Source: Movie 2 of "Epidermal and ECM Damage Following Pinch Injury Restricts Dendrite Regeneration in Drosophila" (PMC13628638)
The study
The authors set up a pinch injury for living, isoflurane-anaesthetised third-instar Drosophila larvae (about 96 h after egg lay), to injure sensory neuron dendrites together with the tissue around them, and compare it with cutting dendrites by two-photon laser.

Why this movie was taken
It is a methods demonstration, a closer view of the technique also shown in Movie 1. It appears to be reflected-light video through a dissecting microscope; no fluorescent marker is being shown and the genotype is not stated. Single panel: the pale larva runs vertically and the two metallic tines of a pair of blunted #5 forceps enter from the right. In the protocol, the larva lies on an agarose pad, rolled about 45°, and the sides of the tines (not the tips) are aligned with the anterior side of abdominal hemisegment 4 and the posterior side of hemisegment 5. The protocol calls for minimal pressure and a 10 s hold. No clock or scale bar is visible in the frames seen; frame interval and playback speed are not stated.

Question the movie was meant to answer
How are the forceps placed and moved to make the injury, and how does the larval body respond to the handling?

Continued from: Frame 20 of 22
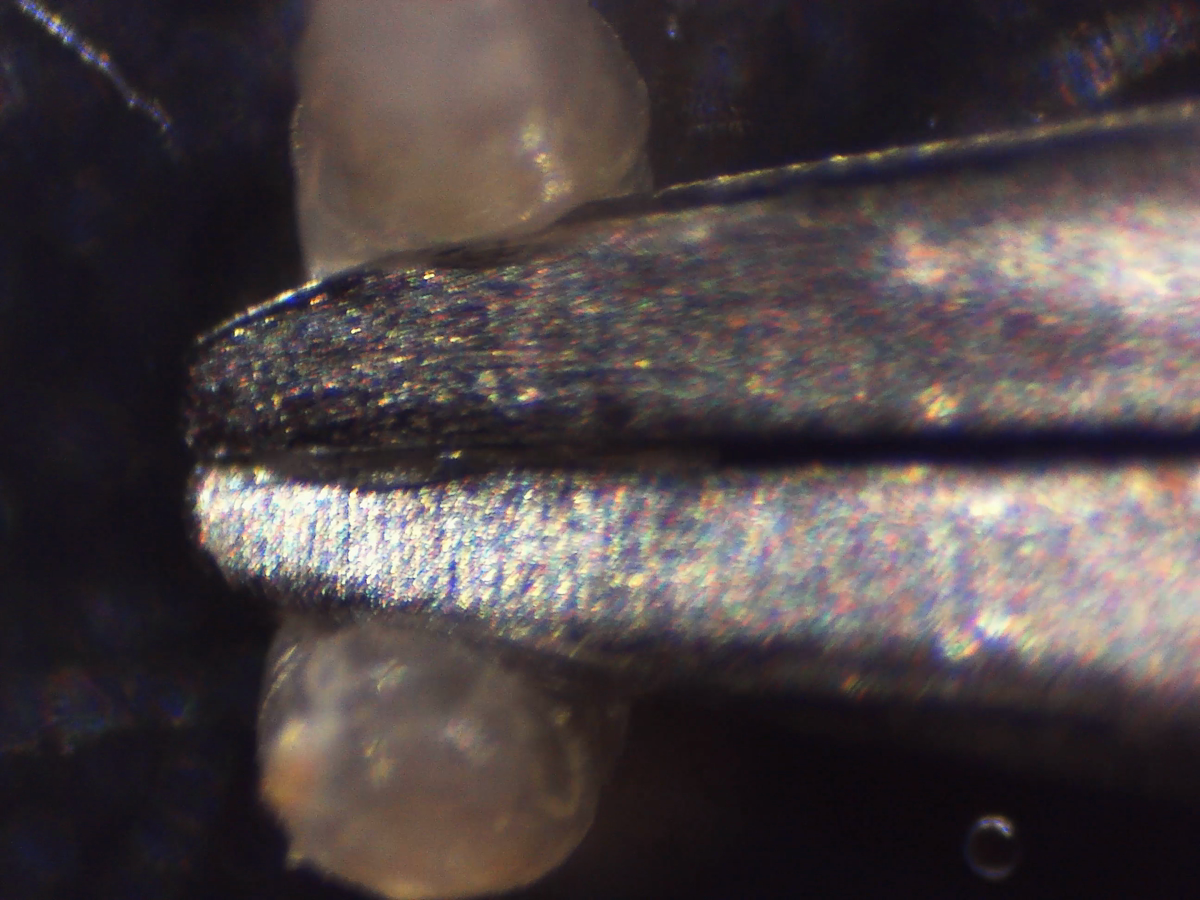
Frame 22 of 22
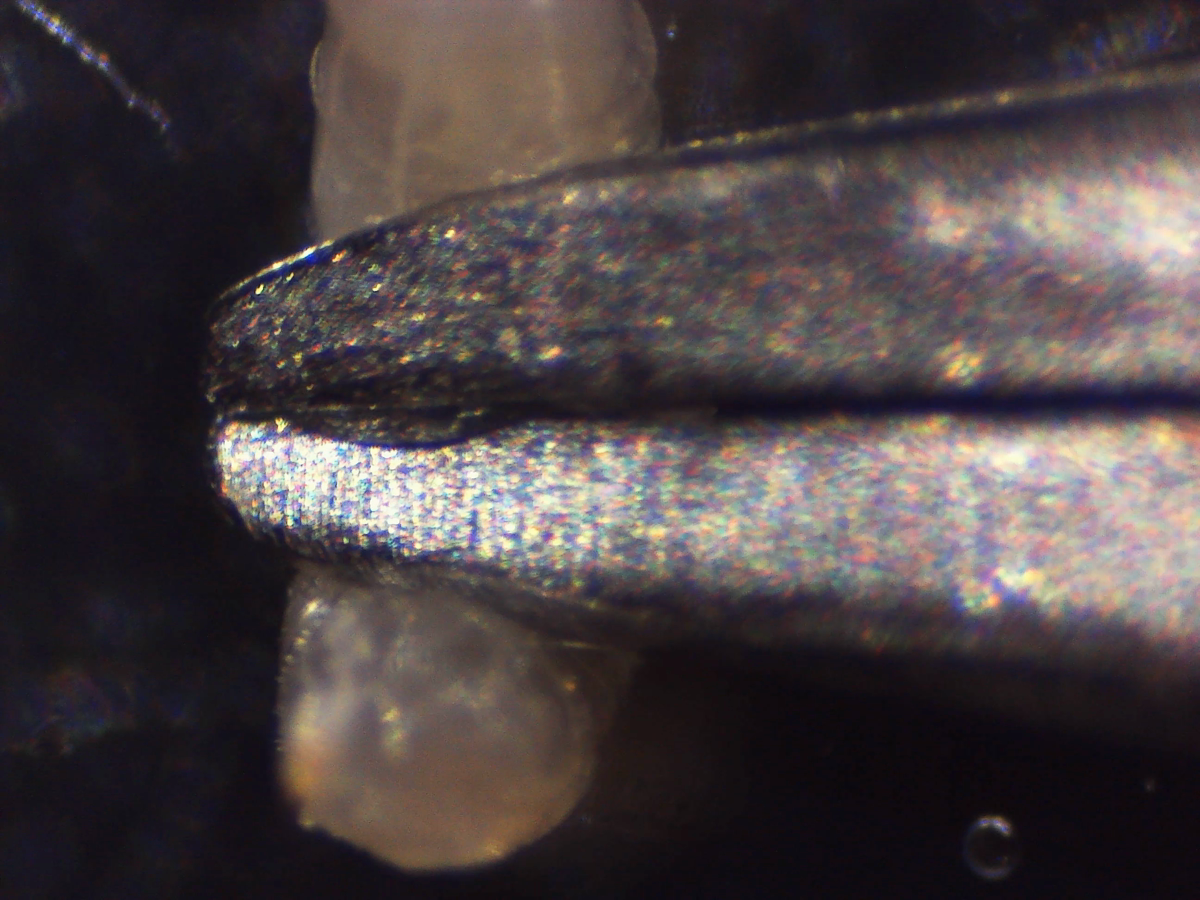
The larva stays clamped to the end, and its body wall shows a passive change of posture rather than a new injury step. The gap holds near its minimum. The tines, tail and head-side trunk first drift a little together, sideways and headward, and then make a larger headward shift, so the pinched wall is probably still gripped. In that last step the tail tip follows only part of the way.

Beyond the other tine, the swollen head-side shoulder straightens into more parallel, scalloped flanks, and faint lengthwise lines, probably tracheae, become visible again. The tail dome narrows by several percent and lengthens slightly, while its curved tube fades. Rolling or tilting fits both ends best, though redistributed haemolymph or a focus change could contribute. The returning lines further weaken any case for tracheal rupture.

No leak, escape roll or peristalsis is evident, the last two as expected under anaesthesia. Dryness does not argue against injury: in other larval pinch assays the cuticle stays intact and does not bleed although the epidermal sheet beneath is broken (PMC6352908). Because release is not shown, neither recoil nor dendrite and epidermal damage can be assessed, and the 10 s hold cannot be verified.

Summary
The larva behaves as a pressurised, fluid-filled tube whose flexible wall carries cuticle, epidermis and sensory dendrites. No clock is visible, so times are frame numbers. In frames 1–7 the wall mostly shifts, rolls and spreads sideways while the gap between the tines narrows by about 8% overall; a first small closure at frame 4 is half undone at frame 5, and the wall returns with it. From frame 7 to 12 the pinched stretch shortens by about a third, with transverse creases and then a rounded bulge. From frame 12 to 17 it collapses to a narrow strip about half again as wide as at the start. At frame 17 the tail end, with what is probably an orange posterior spiracle, is drawn into view, and the body on both sides becomes smoother, rounder and more opaque. Haemolymph and soft organs displaced from the pinch probably contribute, together with tilting; the spiracle's swing at frame 18 shows that the tail also rolls. By frame 20 only a shadowed sliver remains, and the squeeze is held through frame 22. Epidermis and dendrites are presumably folded and compressed with the wall, but neither is resolved. The tracheae stay continuous wherever they can be followed, and no leak is evident; larval pinch wounds in other work also leave the cuticle intact while breaking the epidermis (PMC6352908), so this says little about injury.

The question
Partly answered. Placement is clear: the sides of the tines lie across the trunk in frame 1, shift along and across it through frame 12, and then close in uneven steps to near-contact by frames 20–22. The wall shortens, creases, bulges and spreads, while neighbouring regions round up and the body rolls or tilts with the forceps. The change of posture at both ends during fast closure would fit the slight scooping motion described for Movie 1, but vertical movement cannot be measured from above. No escape roll or peristaltic wave is evident, consistent with anaesthesia, but a small contraction during fast closure cannot be excluded. The movie does not independently identify A4 and A5, measure force, verify the 10 s hold, show release and recoil, or reveal dendrite or epidermal injury.

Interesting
1. Segments outside the pinch round up (frames 17–22). Displaced haemolymph and organs may stretch their epidermis and neurons, making neighbours imperfect uninjured controls. Confidence is moderate, because tilting also changes their outline. Side-view imaging, with calcium and epidermal membrane reporters in adjacent segments, would test this.

2. The final squeeze may be uneven around the body: a dark pocket remains between the tines near their tips in frame 22, while they look closer together toward the base. Dendrites could then receive different loads depending on their position. Confidence is low, since shadow, or a fold of wall bulging over the metal, could produce this; a notch in the metal is less likely, because the same edge looks nearly straight earlier. Mapping dendrite breaks and epidermal gaps against circumferential position, or using a pressure-sensitive film, would help.

3. The dorsal trunk crosses the pinched wall and bows by frame 12, then is lost from view there. Brief airway narrowing could add local hypoxia to the mechanical injury. This is speculative, because no collapse is visible. Imaging the air-filled lumen during and after release, together with a hypoxia reporter, would test it.

